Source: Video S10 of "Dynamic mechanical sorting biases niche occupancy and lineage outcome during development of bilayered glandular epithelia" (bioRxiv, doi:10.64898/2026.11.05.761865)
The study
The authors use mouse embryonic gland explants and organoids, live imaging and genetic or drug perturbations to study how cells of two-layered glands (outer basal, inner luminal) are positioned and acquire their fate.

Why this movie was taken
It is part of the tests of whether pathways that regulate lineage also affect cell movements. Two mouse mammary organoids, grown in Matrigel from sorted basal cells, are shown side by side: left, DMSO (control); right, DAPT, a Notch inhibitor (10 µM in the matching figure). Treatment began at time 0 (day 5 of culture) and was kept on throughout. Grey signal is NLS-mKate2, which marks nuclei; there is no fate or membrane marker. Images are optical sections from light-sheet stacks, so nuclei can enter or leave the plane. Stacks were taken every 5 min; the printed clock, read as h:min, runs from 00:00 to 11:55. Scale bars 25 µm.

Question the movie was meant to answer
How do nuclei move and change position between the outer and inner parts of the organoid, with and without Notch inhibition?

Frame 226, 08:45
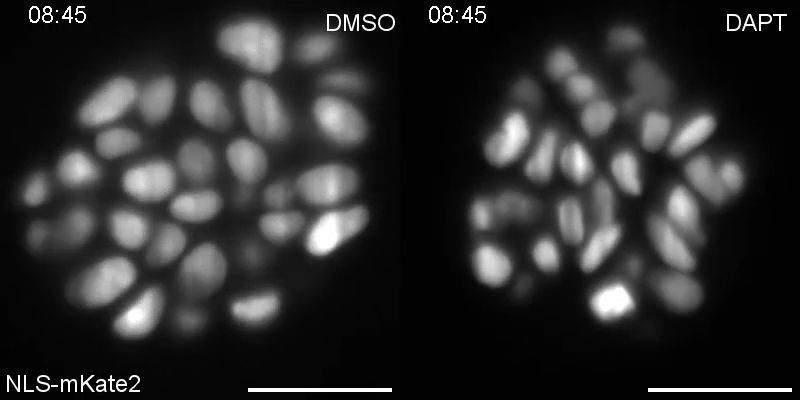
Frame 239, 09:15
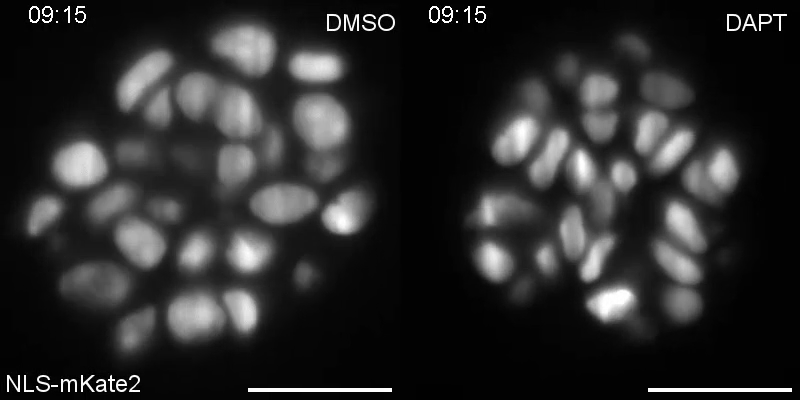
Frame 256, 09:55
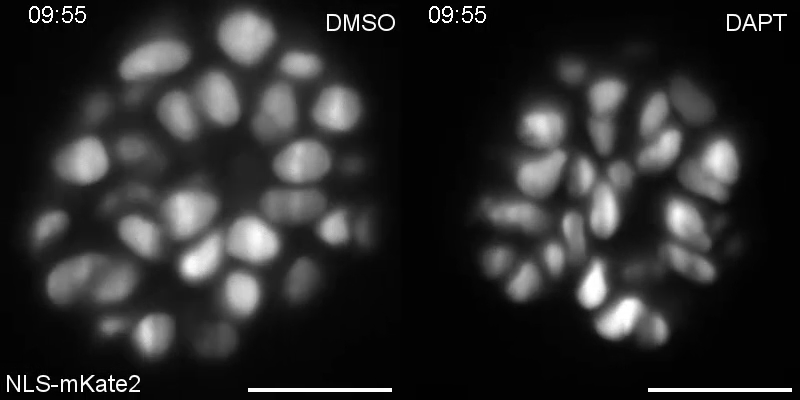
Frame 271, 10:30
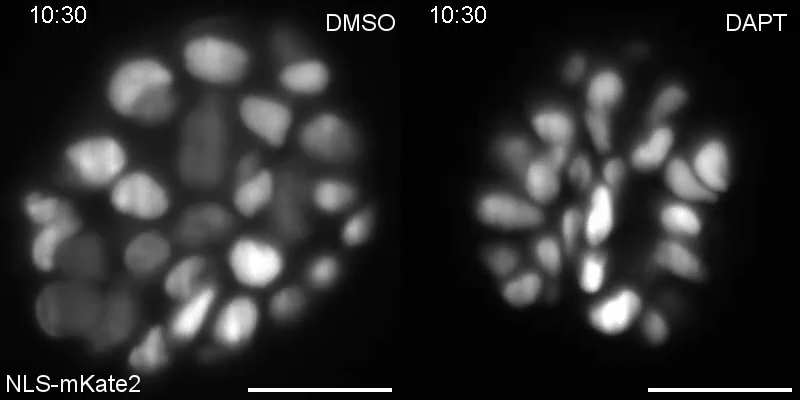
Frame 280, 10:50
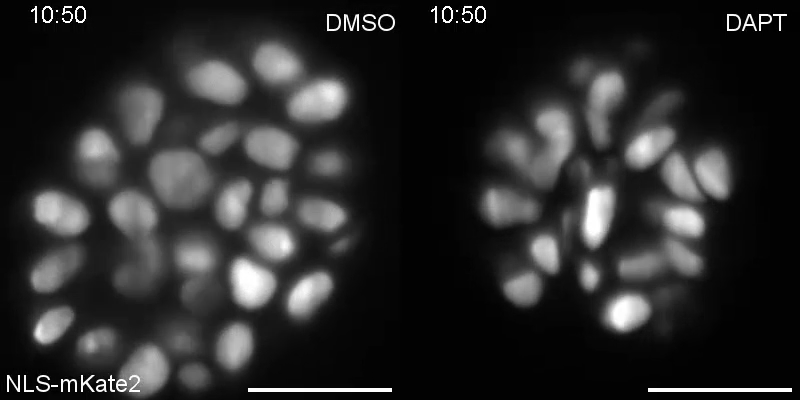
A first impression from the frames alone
Under DAPT, outer nuclei become slender and point radially like a rosette, while many control rim nuclei stay parallel to the edge. Seen: from about 08:45 the DAPT nuclei narrow. By 10:50-11:55 many at the top, left and right taper toward the centre like petals, whereas top and right rim nuclei in the control lie tangentially. Known: radially aligned, wedge-shaped nuclei usually mark columnar cells sharing an apical focus, while flattened tangential nuclei fit cells spread on matrix. Inference: the treated organoid may be polarising or columnarising. That would be unexpected if losing Notch only favours basal fate. A short palisade at the lower rim before 02:20 means the tendency may predate the drug.

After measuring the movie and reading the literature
Rim nuclei point inward in one Notch-blocked organoid
In the single Notch-blocked mammary organoid filmed, rim nuclei tend to point toward the centre, while in six organoids without the drug they tend to lie along the edge; the difference is there within two hours, so the film cannot show that the drug caused it.

The tests that would decide this cannot be run here: there is one DAPT organoid in the movies, no z-stack, no time before the drug and no apical marker. Drug cause and polarity are therefore untested.

What is seen is a difference in how rim nuclei point. Basal cells of a two-layered gland usually lie flat on the matrix. In the DAPT organoid, rim nuclei are net radial in 33 of 36 sampled stacks; in the control beside it, in 2 of 36. All six non-DAPT organoids measured, including TRULI and YAP-S127A ones, are net tangential, apart from a neutral first quarter in Video S6.

Several measurements go against the first reader. Radial alignment does not begin at 08:45: it is present from 1-2 h and stronger at 4-6 h than at the end, and a lower-rim palisade is visible in the first 15-50 min. In the first hour the two halves are not separable. Single-stack tests against the same-movie control reach p<0.05 in only 3 of 8. With a shallow rim cut the DAPT value is near zero. DAPT nuclei are not clearly more elongated than control ones, and the control itself becomes less tangential late.

What does change late is narrower nuclei, more inward taper, and a centre that fills: inner nuclear area rises from about 0.26 to 0.34 while the section shrinks and the control grows. This is probably the petal-like picture the reader saw. Crowding in an organoid that fails to grow, or a shifted section, could contribute.

The paper says nothing on shape or angle in the passages searched. Its Fig 5A shows, without comment, slender cells, some p63-positive, meeting at a point in ITGA6, and mostly p63-positive cells with radial borders and strong central E-cadherin. This supports columnar basal-like cells under Notch inhibition, but those organoids were treated from the start of culture. The only other live DAPT organoid, Fig 5K, is mixed by eye, with rounded nuclei and no clear rosette.

Nearest opened papers are this preprint and PMC3651093, where DAPT breaks neural rosettes, the opposite direction. Searches found no report in mammary organoids.

Verdict: radial rim orientation confirmed in one of one DAPT organoid filmed; late onset rejected; a columnar-like layer is the best reading; chance difference between organoids remains the main rival to a drug effect. The next test is 3D nuclear angles in the authors' replicate stacks from before drug addition, with ZO-1 or aPKC staining.

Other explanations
1. Pre-existing or chance difference between organoids (about 55% as main cause). FOR: palisade at 15-50 min, n=1, Fig 5K DAPT mixed. AGAINST: 6 of 6 non-DAPT organoids net tangential; first-hour halves not separable; Fig 5A.
2. Crowding or shrinkage without apical polarity (about 30%, overlaps). FOR: smaller section, narrower nuclei, filling centre. Cannot be excluded with a nuclear marker.
3. Off-centre section (about 15%). FOR: radius falls, nuclei leave the plane; it could also make the centre look filled. AGAINST (geometry, inference): nuclei near a pole should look shortened, yet aspect ratio rises. Not tested: no z data.
4. Segmentation or edge bias (<10% for the sign). Two smoothing levels and two rim definitions keep the sign; the shallow 40-px cut weakens it to about zero.
5. Fate homogenisation or bumpy shape in general: TRULI and YAP-S127A organoids remain net tangential (S -0.24 and -0.45), which speaks against this, one organoid each.

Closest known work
Nearest: the source preprint 10.64898/2026.11.05.761865 (opened): same drug, cells and movie; Fig 5A already shows some converging cells. Left as new: measured radial rim orientation in one live DAPT organoid, its early timing, and the filling centre. PMC3651093 (opened, passages): DAPT breaks neural rosettes within 15 h; same drug, opposite direction, other tissue. PMC12084385 (opened, passages): Notch1 activation turns basal cells luminal and moves them inward, the reverse perturbation; no DAPT rosette in the passages. PMC11183262 (opened, passages): embryonic mammary lineages and Notch; no shape result in the passages. PMC5235355 (abstract only): Notch maintains zebrafish lateral-line rosettes. PMC10281517 (abstract only): RTK signalling keeps human lung organoids columnar. 8 searches of titles and abstracts found no radial basal nuclei in Notch-inhibited mammary organoids.

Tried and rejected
First segmentation cut the top rows; redone. Onset at 08:45 rejected. 'More elongated than control' not supported. Repeated frames removed. Fig 5K as a clear repeat: rejected by eye, mixed. TRULI and YAP-S127A do not copy it. S6 and S12 masks clip some nuclei and use approximate scale, so only the sign of their S is used. Not done: 3D angles, single-nucleus tracking, mitosis counts.

